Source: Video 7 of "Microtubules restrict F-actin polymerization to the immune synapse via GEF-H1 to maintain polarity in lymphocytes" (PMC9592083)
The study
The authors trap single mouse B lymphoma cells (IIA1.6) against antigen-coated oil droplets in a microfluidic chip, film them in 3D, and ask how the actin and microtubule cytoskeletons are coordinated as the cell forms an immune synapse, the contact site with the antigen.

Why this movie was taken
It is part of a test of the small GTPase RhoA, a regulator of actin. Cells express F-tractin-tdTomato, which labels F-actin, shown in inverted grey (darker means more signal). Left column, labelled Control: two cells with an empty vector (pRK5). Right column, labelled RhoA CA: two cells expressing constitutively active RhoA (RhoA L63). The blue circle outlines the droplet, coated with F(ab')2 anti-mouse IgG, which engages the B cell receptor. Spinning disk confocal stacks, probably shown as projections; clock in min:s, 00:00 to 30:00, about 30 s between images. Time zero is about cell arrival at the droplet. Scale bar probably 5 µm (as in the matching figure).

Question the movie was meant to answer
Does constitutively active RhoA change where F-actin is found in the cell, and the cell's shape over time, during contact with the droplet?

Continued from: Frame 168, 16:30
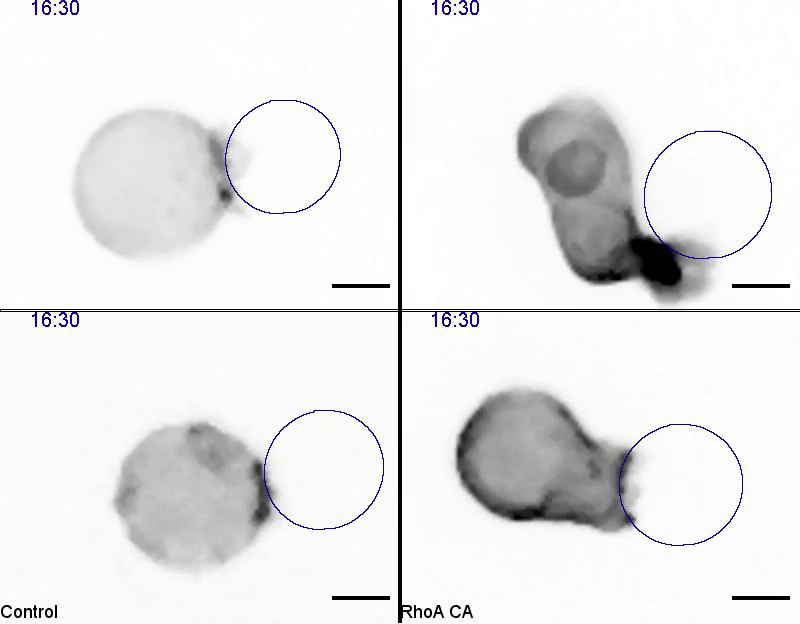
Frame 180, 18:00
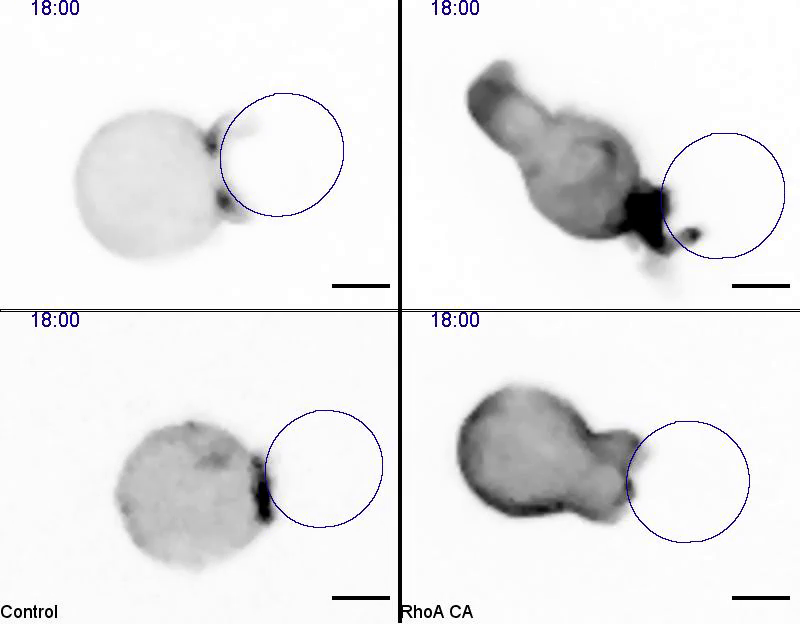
The lobed RhoA CA cell is rounding its main body while venting pressure through a new rear lobe. The densely stained flank of the trunk bulges out by 17:00; a pale tip then pushes beyond a darker band, and by 18:00 the lobe has a long pale shaft. The band is probably older cortex that the membrane outran, as in successive blebs. The disc gains a dense edge at 17:00, then pales to a round outline by 17:30 and to broken arcs by 18:00. This fits a lobe merging with the body, its old cortex disassembling inside, better than a nucleus. At the front the node stays massed while a small bud forms beside it by 17:30 and is dense over the droplet by 18:00.

The rounder RhoA CA cell forms an edge focus by 17:00 and loses it by 17:30. Its front then splits into two blunt lobes, with the rear cortex still thick.

The upper control rebuilds foci at both contact edges by 18:00, with faint sheets following the droplet, supporting a cup or ring of spreading actin. The lower one is not renewed at 17:30, but by 18:00 its synaptic F-actin has condensed into a dense band.

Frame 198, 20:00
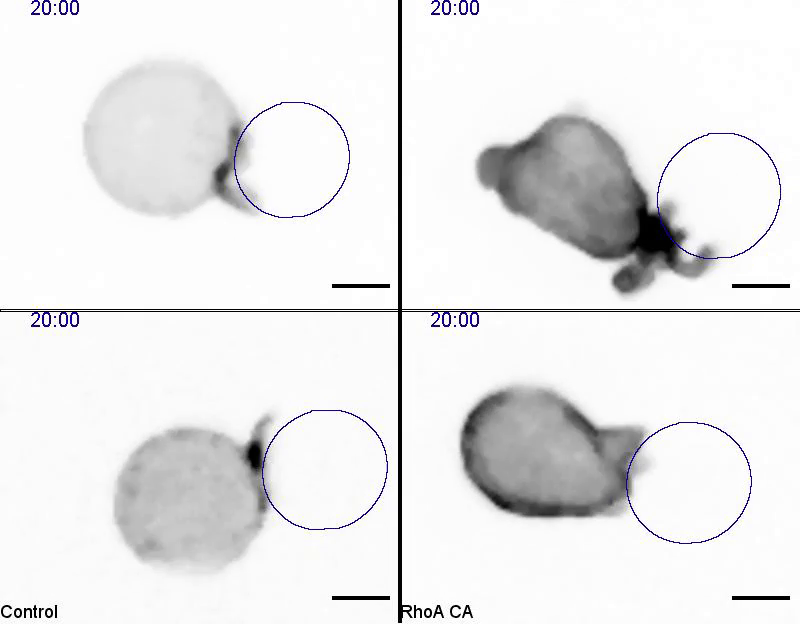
The lobed RhoA CA cell is drawing its rear lobe back into the body while pressure finds a new outlet. The lobe loses its dark band by 18:30, and its junction widens until lobe and trunk merge. A flank bulge swells by 19:30, then shrinks by 20:00 to a small bud with an F-actin-rich base, leaving one tapered body. Active RhoA and myosin II probably keep the front node contracted while rear cortex repeatedly fails and reforms. Around the node, a pale lobe becomes a denser bud, and a curved process reaches the droplet bud that had looked isolated, supporting a missed link.

The rounder RhoA CA cell loses one side of its waist as one front lobe merges with the body. An F-actin line separates the remaining pale lobe, perhaps older cortex beneath a bleb; the rear cortex stays thick.

The lower control's synaptic F-actin splits, nearly vanishes by 19:30, then returns within 30 s as a dense edge focus with a thin protrusion curving along the droplet. The upper control's body shifts sideways along the droplet by 19:30 and its foci move to one edge, also with a protrusion, so a change of orientation may contribute there. Both recover or keep polarity while staying round.

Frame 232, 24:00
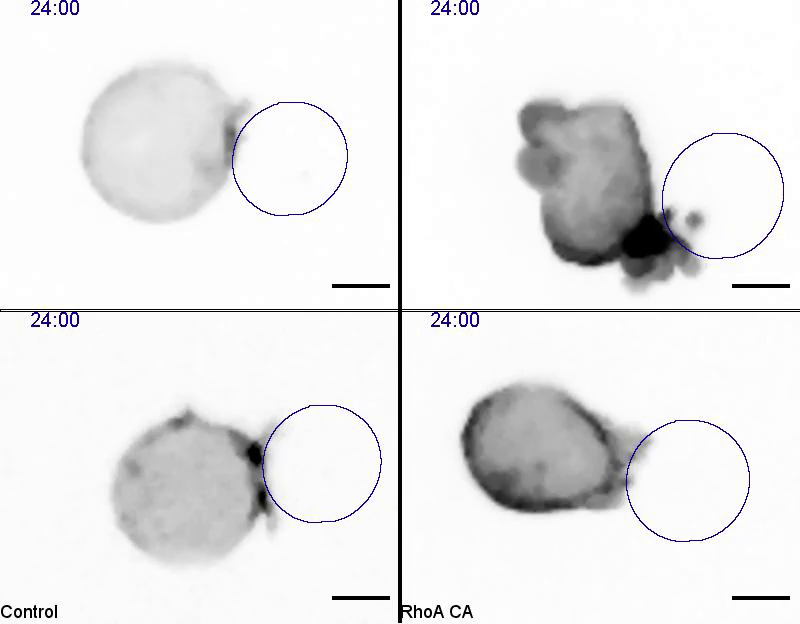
The lobed RhoA CA cell keeps a dense F-actin node beside the droplet while its remaining cortex repeatedly yields. A rear bleb spreads around the body and gains a dense rim by 22:00, leaving a round inner contour that largely fades by 23:00. This supports internalised old cortex disassembling after a new one forms. Another bleb then opens its base, merges into an elongated body by 24:00 and carries two new buds. Myosin-driven pressure probably keeps finding the weakest cortex. Small spots over the droplet may be fragments or ends of unseen tethers.

The rounder RhoA CA cell builds contact foci from 21:30. By 24:00 F-actin crosses its front behind pale lobes, as if cortex had reassembled beneath blebs, while thick rear cortex persists.

The lower control's synaptic F-actin appears at one edge, spans the contact by 21:00, favours the opposite edge by 22:00 and is back at the first by 22:30, suggesting sequential assembly or a wave. It fades at 23:00 and returns as two foci, with a small spike elsewhere. The upper control alternates between edge patches and a band. Both bodies stay round.

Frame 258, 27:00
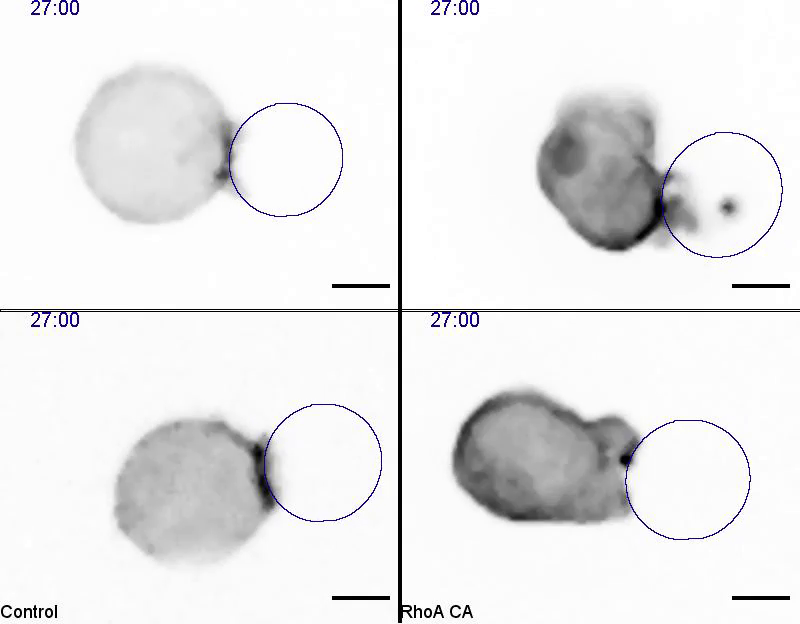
The lobed RhoA CA cell loses its massed front node: dense until 25:30, it is reduced by 26:30 to a thin F-actin crescent along the droplet-facing cortex. The node was therefore long-lived but not permanent. Its loss probably reflects disassembly or release of contraction. The body meanwhile becomes compact, as the rear lobe that lengthened by 25:00 is lost and a pale bulge opens at another site, so blebbing continues. Its projected area falls by about a sixth from 25:30 to 27:00, so a turn toward end-on view may exaggerate the compaction. A dense spot over the droplet stays separate, now more like a shed fragment, though a thin tether remains possible.

The rounder RhoA CA cell concentrates a contact focus by 26:30, with an F-actin line still separating one front lobe from its thick-cortexed body.

The lower control briefly loses confinement. F-actin gathers at one contact edge at 24:30, drains from the synapse by 25:00, and by 25:30 feeds a curved protrusion on the neighbouring flank, which collapses into a flank patch at 26:00. By 26:30 F-actin is back at the synapse, so polarity is actively re-established, probably by persistent receptor signalling. The upper control's synaptic actin nearly vanishes at 26:30, then returns at both contact edges. Both remain round.

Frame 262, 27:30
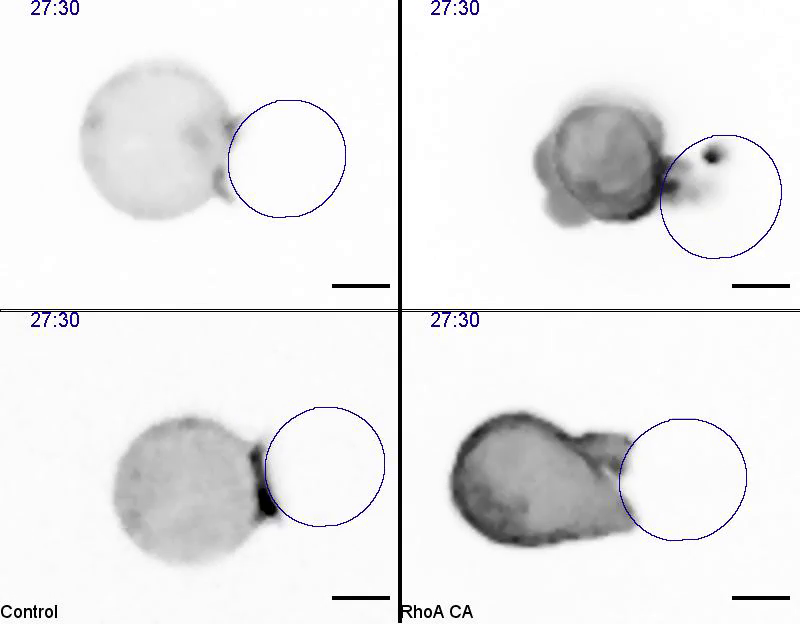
The lobed RhoA CA cell now shows blebs on several sides at once. A round F-actin contour encloses most of its body, and pale lobes bulge beyond it at the rear and on the flank next to the droplet. The contour is probably older cortex from which membrane has lifted, as seen around 22:00, though the cell has its smallest projected area so far and may be seen nearly end-on. The droplet-facing crescent persists, with a small dense bud at the contact. The isolated spot over the droplet lies nearly 5 µm from its previous position. If it is the same object, that favours a mobile fragment or a bud on an unseen tether.

The rounder RhoA CA cell starts to swing around its contact, its body moving about 2 µm sideways in 30 s while the droplet stays in place. It loses its contact focus as its front splits into two arms with a gap between them. The body tapers into the broader arm, and an F-actin line still separates the other. The arms may be pulled apart by the swing, or contractility of the thick rear cortex may drive cytoplasm forward into one.

The lower control's synaptic band condenses towards one contact edge, while the upper control keeps weak patches at both. Both stay round.

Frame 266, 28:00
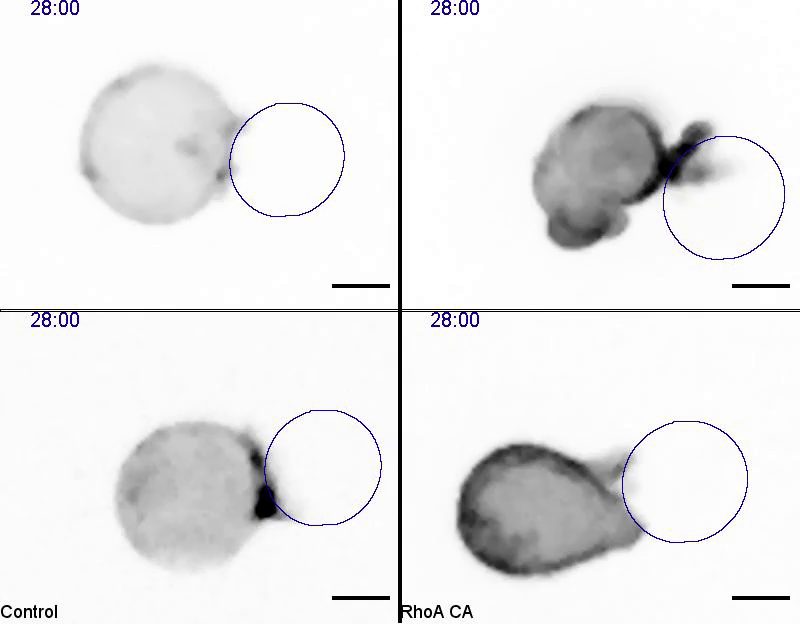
The lobed RhoA CA cell is rebuilding its contracted front while the rear keeps yielding. Within 30 s, F-actin gathers at the droplet-facing tip into a dense stalk ending in a rounded bud, close to where the isolated spot lay. The spot is gone, so it was more likely the end of a missed process than a shed fragment, and the front node's loss was temporary. The round contour in the body breaks up at the rear as body and blebs merge, fitting disassembly of old cortex. Next to it, a lobe carries a dense F-actin band with paler bulges beyond, probably another bleb outrunning its cortex.

The rounder RhoA CA cell keeps swinging around its contact, its body moving a further 2.4 µm. Its smaller arm pales and shrinks, perhaps emptied, withdrawn or turned out of focus by this movement. The F-actin line at its base now forms the flank of a pear-shaped body, and thick cortex now shows along the flank that had looked thin, which the turn could bring into view. The front stays anchored at the droplet, so adhesion there holds while the body moves.

The lower control keeps its dense edge focus. The upper control's contact patches weaken while a small far-side patch appears, so its actin is less confined.

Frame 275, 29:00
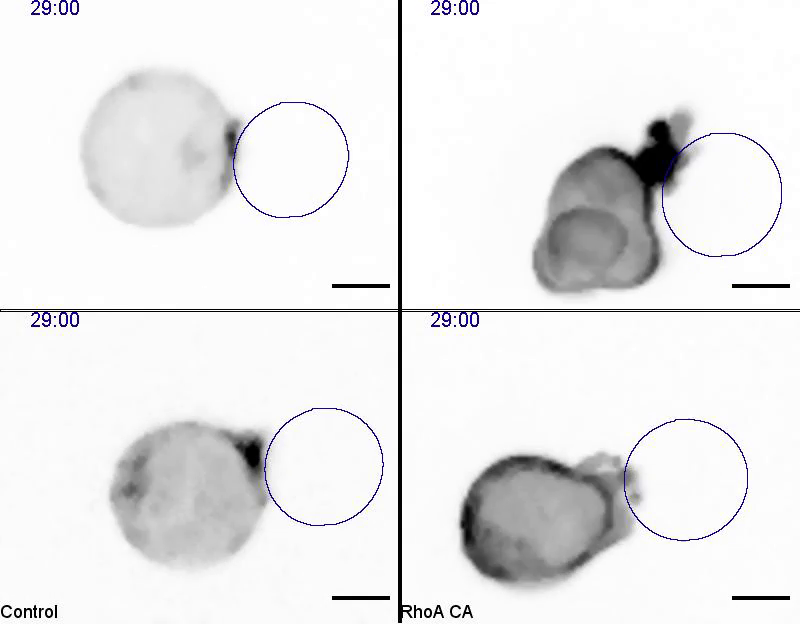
The lobed RhoA CA cell re-forms its dense F-actin node beside the droplet, confirming that its loss by 27:00 was temporary. The stalk thickens by 28:30 as a pale lobe extends over the droplet; by 29:00 that lobe has pulled back or swung aside, and a dense bud joins the enlarged node. Myosin II probably gathers and compacts this actin. The body swings several micrometres around this node. At the rear, a densely stained lobe at 28:30 gives way to a disc within the body, probably the same lobe overlapping in projection after the swing, while pale bulges persist.

The rounder RhoA CA cell stops swinging and closes an F-actin line across its front, leaving pale, ragged lobes against the droplet. This resembles 24:00 and suggests cortex reassembling behind blebs, or a boundary left as they expand. Its rear cortex stays thick, but the thinnest stretch now lies on the opposite flank from before the swing, fitting a turned cell.

The lower control's synaptic F-actin spans the contact at 28:30, then concentrates at the opposite edge with a short protrusion, supporting wave-like or sequential turnover; far-side patches also strengthen. The upper control rebuilds a contact band as its far-side patch fades. Both stay round.

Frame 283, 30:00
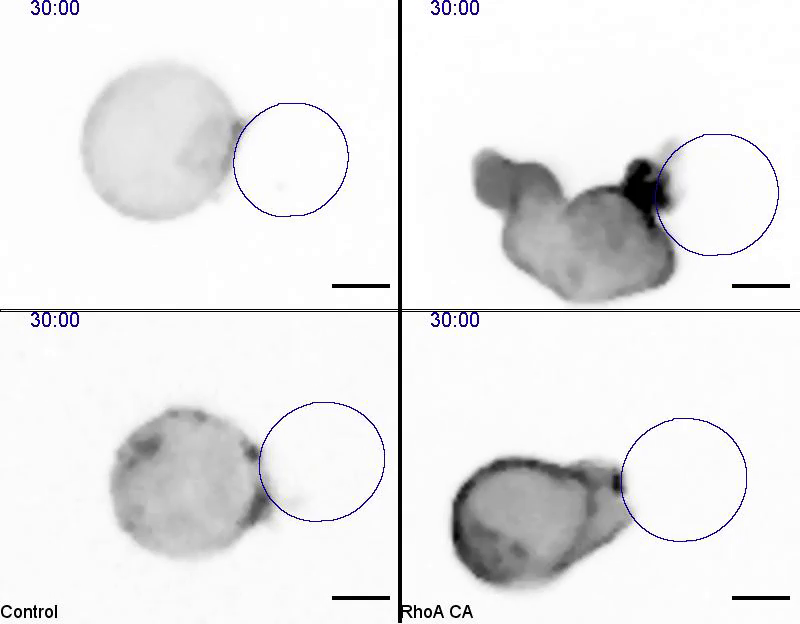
The lobed RhoA CA cell ends the movie still venting pressure at its rear while its F-actin node stays massed against the droplet. The disc in its body is gone by 29:30 as a pale bleb and a denser lobe emerge at the rear. By 30:00 a long two-part lobe with a paler tip projects there, supporting the reading of the disc as an overlapping lobe. The pale lobe at the droplet largely fades.

The rounder RhoA CA cell forms small contact foci at 29:30, then one dense edge focus as its ragged front becomes a blunt cone. The internal F-actin line and thick rear cortex remain.

The lower control shifts F-actin to the opposite contact edge, with a faint protrusion, but far-side patches persist. The upper one's synaptic actin weakens to a faint patch. Both stay round.

In these few cells, active RhoA thus permits F-actin at the contact but disrupts cortical confinement and shape, probably through formins and myosin II.

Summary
B cell receptor engagement directs F-actin assembly to the antigen contact, while the remaining cortex normally stays thin enough to keep the cell round. Both controls begin polarising F-actin to the droplet by 00:30, having started with a far-side tuft or patches. From 01:30 on, typically about 80% of their concentrated F-actin lies within 2 µm of the droplet. It turns over within a minute as bands, edge foci and thin sheets (08:00). It sometimes nearly vanishes (lower 19:30, upper 26:30) or moves to a flank (lower 25:30) and returns, probably through receptor-driven Arp2/3 activity. It is weaker or less confined by 30:00, yet both cells remain round.

The RhoA CA cells are abnormal from 00:00. The rounder one keeps a thick F-actin cortex, makes a contact neck by 03:00, is waisted at 08:00, swings about 5 µm around its contact from 27:00 to 28:30 and ends pear-shaped with a blunt cone. The lobed one blebs throughout, with apparent cycles of pale expansion, rim assembly and retraction, and starts with an F-actin-rich rear lobe that merges into the body by 06:30. It masses F-actin in a front node from about 09:30, loses it by 27:00 and rebuilds it by 29:00. Excess formin and myosin II activity probably explains both phenotypes, although neither was imaged.

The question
Partly: in these cells, active RhoA is associated with altered F-actin location and cell shape. Controls mostly concentrate F-actin at the synapse and stay round (08:00, 24:00). The rounder RhoA CA cell typically has only about 13% of its concentrated F-actin near the droplet; the lobed one has about 23% early (to 06:30) and 50% later. Both become waisted or lobed (08:00, 13:30, 30:00). Contact actin is not abolished: the rounder cell forms foci there, and the lobed cell's node sits beside the droplet. The defect is best described as lost confinement with unstable shape. In the same study's movie of nocodazole treatment, a cell without microtubules is also lobed, with most F-actin away from the droplet. In other cells, microtubules hold the RhoA activator GEF-H1 inactive and release it when they depolymerise (PMC7399486), so active RhoA may mimic microtubule loss here. Two cells per condition, already different at 00:00, cannot establish frequency or a synapse-specific effect. Differences in expression, projection overlap, cell rotation and stalled clocks also limit comparison of amounts and timing.

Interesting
1. Control synaptic F-actin switches contact edges, as from 22:00 to 22:30 and 28:00 to 29:00 in the lower cell. It could be a travelling wave or independent assembly bursts around a ring. B cell synapses are known to carry transient Arp2/3-built actin foci among formin-made filaments (PMC6917489). The switching is clear, the mechanism uncertain. Faster en face imaging with an Arp2/3 probe and inhibitor (CK-666) would distinguish these.

2. An F-actin line separates the rounder RhoA CA cell's body from its pale front lobes (24:00, 30:00). It could be cortex reassembled behind blebs, or old cortex that membrane left behind. I am moderately sure the line is real but not of its origin. Membrane and myosin II markers, with ROCK or myosin inhibition, would test this.

3. The lobed RhoA CA cell has dense F-actin facing the droplet at 00:00, apparently before contact, disperses it by 03:00, and later builds, loses and rebuilds a node there. Pre-existing polarity, chance orientation or antigen guidance could explain this; I am unsure. Comparing many cells on antigen-coated and uncoated droplets, filmed before arrival, would help.

